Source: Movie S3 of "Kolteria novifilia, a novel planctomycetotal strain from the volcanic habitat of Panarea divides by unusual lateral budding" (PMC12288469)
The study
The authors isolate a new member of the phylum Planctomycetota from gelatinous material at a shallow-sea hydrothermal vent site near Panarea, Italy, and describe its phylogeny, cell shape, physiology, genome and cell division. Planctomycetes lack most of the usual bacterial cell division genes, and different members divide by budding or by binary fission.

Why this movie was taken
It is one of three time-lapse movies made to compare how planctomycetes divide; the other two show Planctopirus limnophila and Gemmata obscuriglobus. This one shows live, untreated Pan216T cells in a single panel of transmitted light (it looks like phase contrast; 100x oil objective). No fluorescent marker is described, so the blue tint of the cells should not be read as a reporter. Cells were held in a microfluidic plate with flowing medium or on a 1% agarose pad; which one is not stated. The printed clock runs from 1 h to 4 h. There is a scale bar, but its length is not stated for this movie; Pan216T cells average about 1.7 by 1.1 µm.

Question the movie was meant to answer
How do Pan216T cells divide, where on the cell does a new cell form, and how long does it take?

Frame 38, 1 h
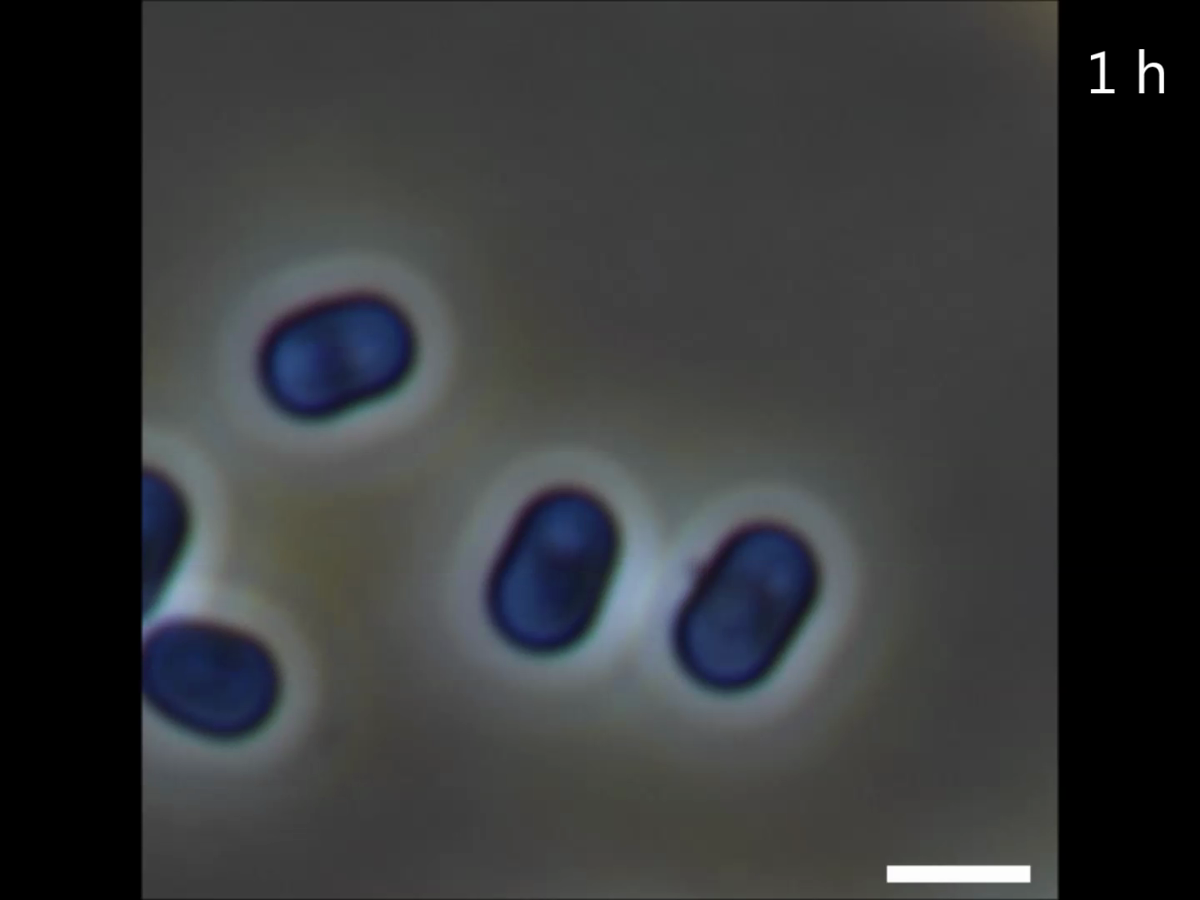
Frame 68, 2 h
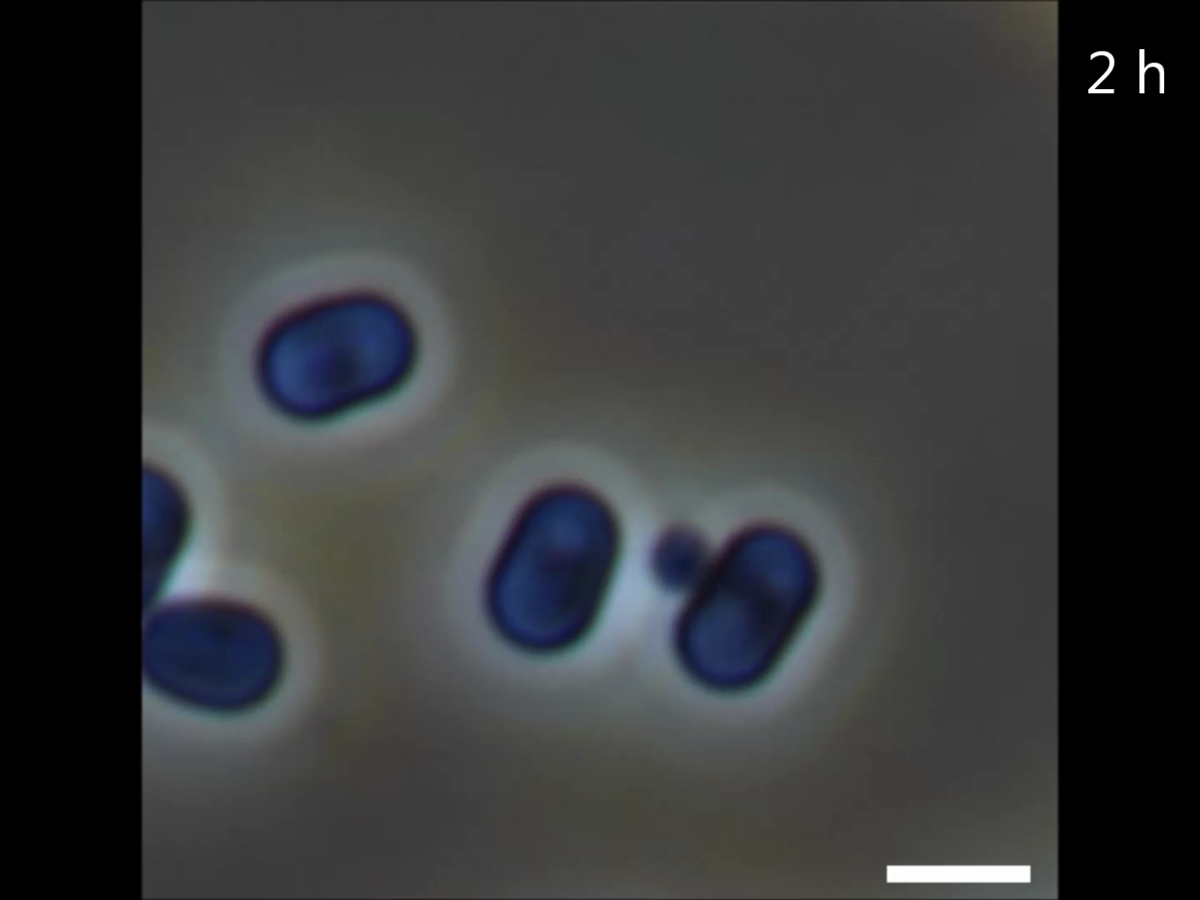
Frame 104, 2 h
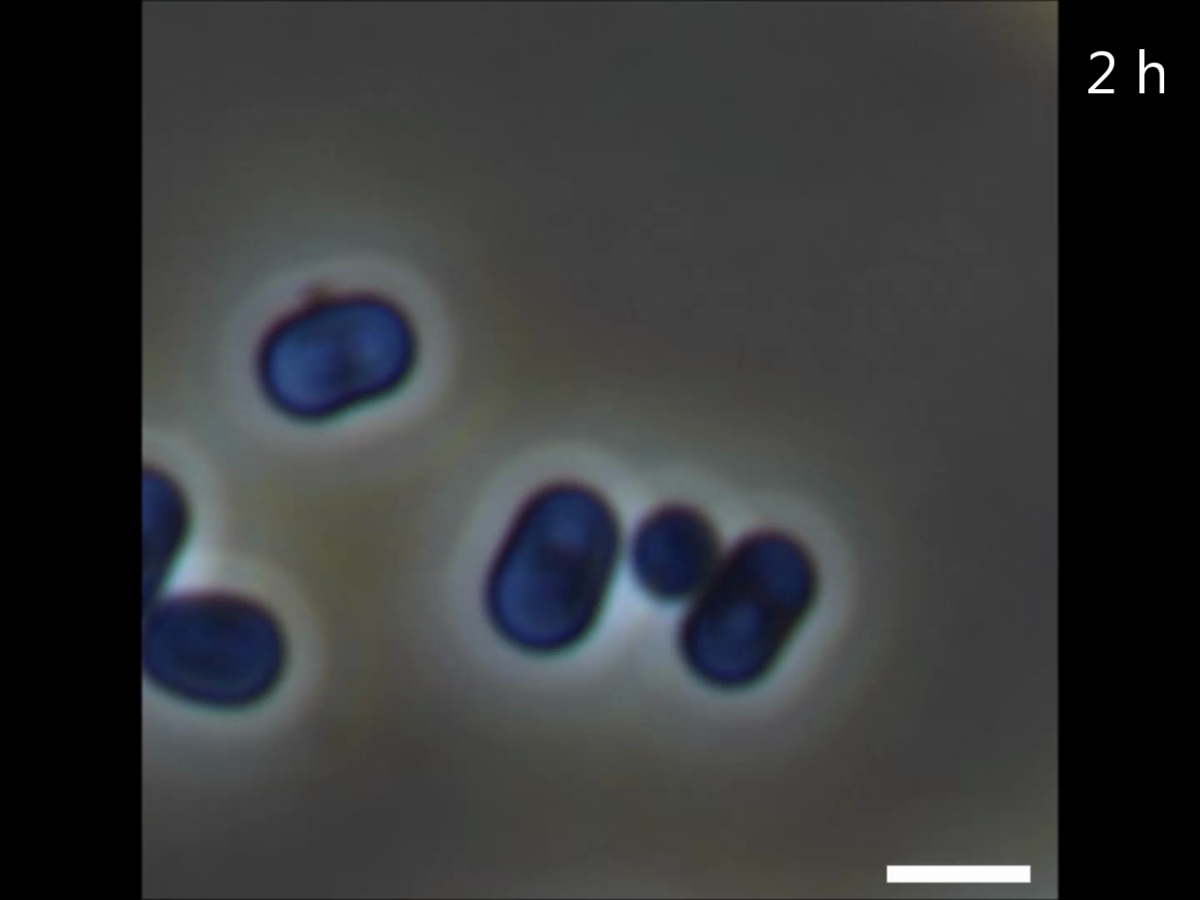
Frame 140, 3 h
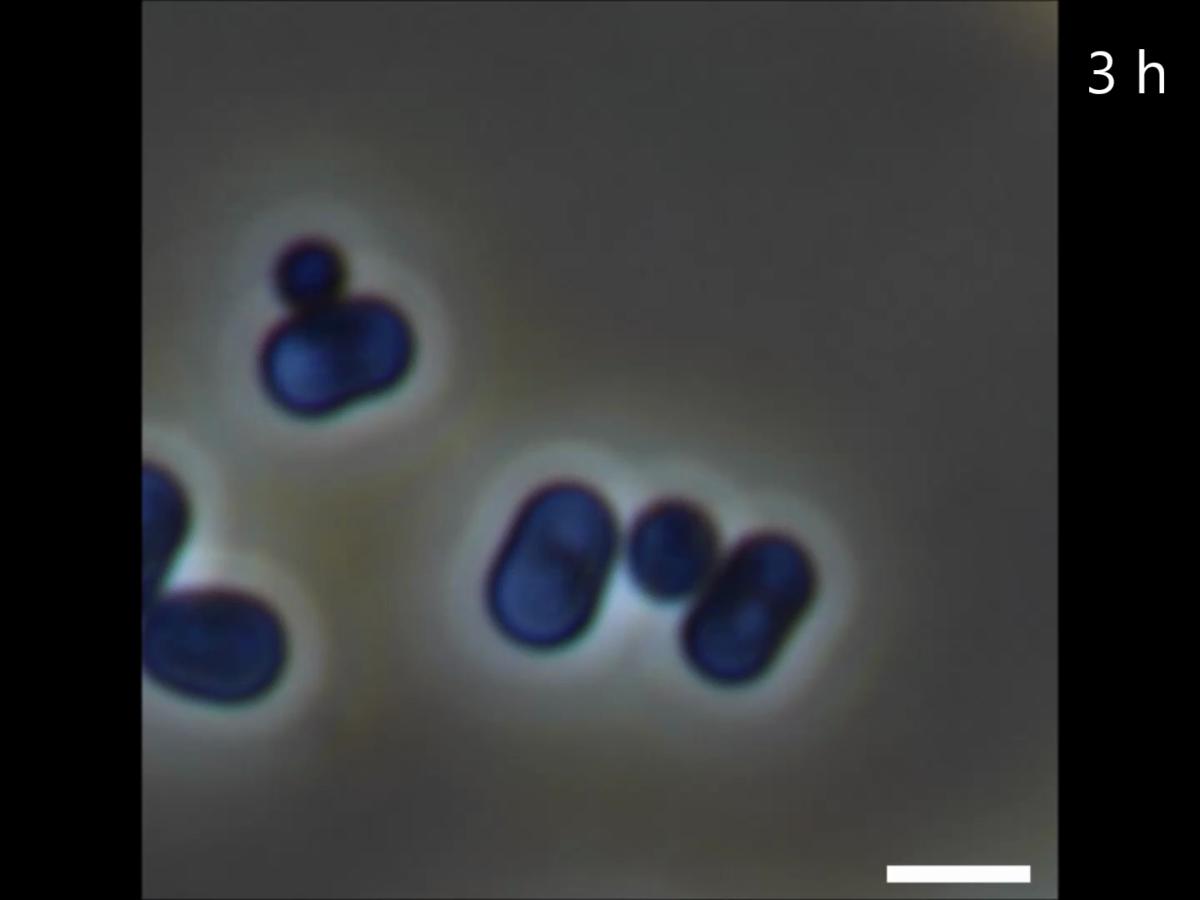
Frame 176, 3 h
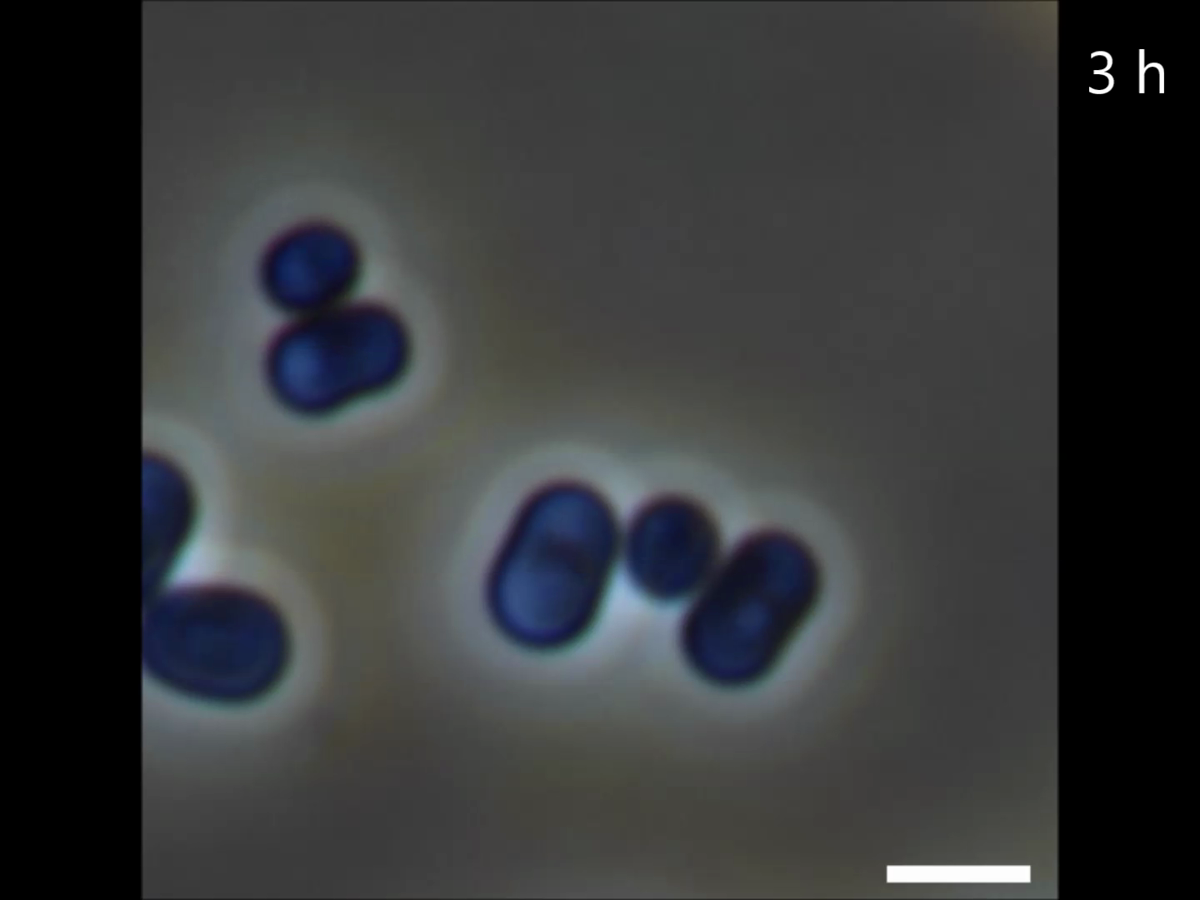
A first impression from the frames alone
Mothers shrink as the bud fills, so mother and daughter roughly share a fixed volume. Each mother becomes shorter and narrower while her bud swells, and stops shrinking when the bud stops swelling. The estimated loss (about a third overall, assuming round cross-sections) is close to what the daughter gains. The inner rod does not shrink over the same frames, which argues against focus or medium changes. Bacterial mothers are usually pictured as keeping their size during budding while synthesis fills the bud. Here filling looks mainly like transfer of cytoplasm, and the mother's wall must contract or be remodelled to follow. How a walled rod loses width as well as length is unexplained.

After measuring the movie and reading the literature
Bacterial mothers shrink as their buds fill
In this bacterium both mother cells seen budding (2 of 2) lost about a third of their apparent volume over roughly an hour and a half while a side bud grew by a similar amount, and the same was seen in a pole-budding relative whose shrinking mothers had already been mentioned in print.

Planctomycetes lack most of the usual division genes, and many divide by budding. In Pan216 the bud comes from the side of a rod. Does the mother keep her size while the bud is built, or pay for it out of her own volume?

What could not be tested comes first. The movies show silhouettes, so dry mass, cell height and the flow of cytoplasm are unknown; transfer and wall contraction are inferences.

What is seen is that she shrinks. In 2 of 2 Pan216 mothers, starting nearly an hour apart, length falls 10-12% and width 18-19% in about 88 minutes. Taken as round, that is 30-32% of volume by segmentation and 38-41% by edge profiles. The loss survives every edge choice. The balance does not: bud volume is 0.8-1.1 of the loss by segmentation, but 0.5-1.0 when the profile edge is moved. The single unbudded rod stayed within about 3% in each window, although it dipped about 5% at one point. Both mothers later regrew slowly.

Movie S1 is the stronger test. In P. limnophila 7 of 7 visibly budding mothers shrank, three of them cut by the border; the four whole ones lost 26-36%. Three whole unbudded neighbours grew, one with a brief 4-6% drop. The half of the mother away from the bud narrowed in 4 of 4 mothers and in 0 of 3 unbudded cells, which argues against halo from the bud, focus or tilt. Two results cut the other way: one border cell shrank with no bud in view, its other pole being off screen, and one mother went on shrinking slightly after her bud had filled. Bud/loss ratios of 0.75-1.32 allow some growth during filling. Gemmata could not be tested.

Net transfer of contents is the best explanation for most of the bud's volume. That most of its mass is transferred is less sure.

The source paper reports transfer of internal components, but in the passages read not shrinkage; Figs 4F, 5C and S3E show it unmeasured or at single times. The central idea is not new: a 2020 paper says of P. limnophila that the bud forms at the apex of size and the mother then 'decreases in total cell volume'. So the first reader's premise that mothers keep their size fails for that species. What remains is the lateral case, the amount and the rough balance: a real, modest addition that needs dry-mass imaging.

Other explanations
1) Edge, halo or focus artefact. Predicts change only near the bud, or in all cells. Against: the far half narrows in 4 of 4 P. limnophila mothers and 0 of 3 unbudded cells. For: errors of a few percent are real (Pan216 unbudded rod ~5% dip; unbudded P. limnophila cell at (914,568) drops 4-6% at frame 58). <5% as main cause.

2) Tilt or change of cross-section. Tilt shortens but should not narrow a rod; flattening widens it. A mother growing taller while narrowing is not excluded, as height was not measured. ~7%.

3) Independent loss of water by the mother, with the bud built by new synthesis. Timing and rough balance speak against independence; dry mass is untested. ~10%.

4) Medium or osmotic change. Mothers in one field shrink at different times and unbudded cells do not follow. <3%. The one cut P. limnophila cell that shrank with no bud in view would be a counterexample if its hidden pole had no bud.

5) Mother keeps her size and all bud volume is new. Against in 2 of 2 Pan216 and 7 of 7 visibly budding P. limnophila mothers.

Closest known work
NEAREST: PMC6952346 (opened, passages read). P. limnophila: 'At the apex of size, the daughter cell bud is formed, and the mother cell decreases in total cell volume.' Same: growth, bud, mother shrinks. Differs: polar budder; no percentage or mother-bud balance in passages read (its supplementary figure S1 was not available to me). Left as new: the same in a lateral budder (2 of 2 mothers), the amount, and the rough balance.

PMC12288469 (source, passages read): transfer of components, no shrinkage stated.
PMC2656463 (passages read): Gemmata bud grows to about mother size with an open passage; no mother shrinkage found.
PMC6650430 (passages read): Hyphomonas moves DNA through its stalk; no mother volume loss found.
PMC13450696, PMC10632474, PMC5147048 (keyword reading): nothing found on mother volume.

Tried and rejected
One green threshold broke up bright interiors; replaced by three thresholds and edge profiles. Right pair frames 58-64 and left pair 118-124 are unusable by area because bud and mother merge. Gemmata radius (53 to 44.5 px) rejected: contrast flips. 'Shrinkage precedes the bud' dropped: one or two images, bud may start out of focus. 'Shrinkage stops exactly when filling stops' dropped as a rule: C570 kept falling slightly. Interior brightness dropped as support: not monotone, not a linear mass gauge. Some P. limnophila buds are lost before the mother's minimum at higher thresholds; their ratios use the last measurable frame. Eight searches found no mother-bud volume balance in a bacterium.

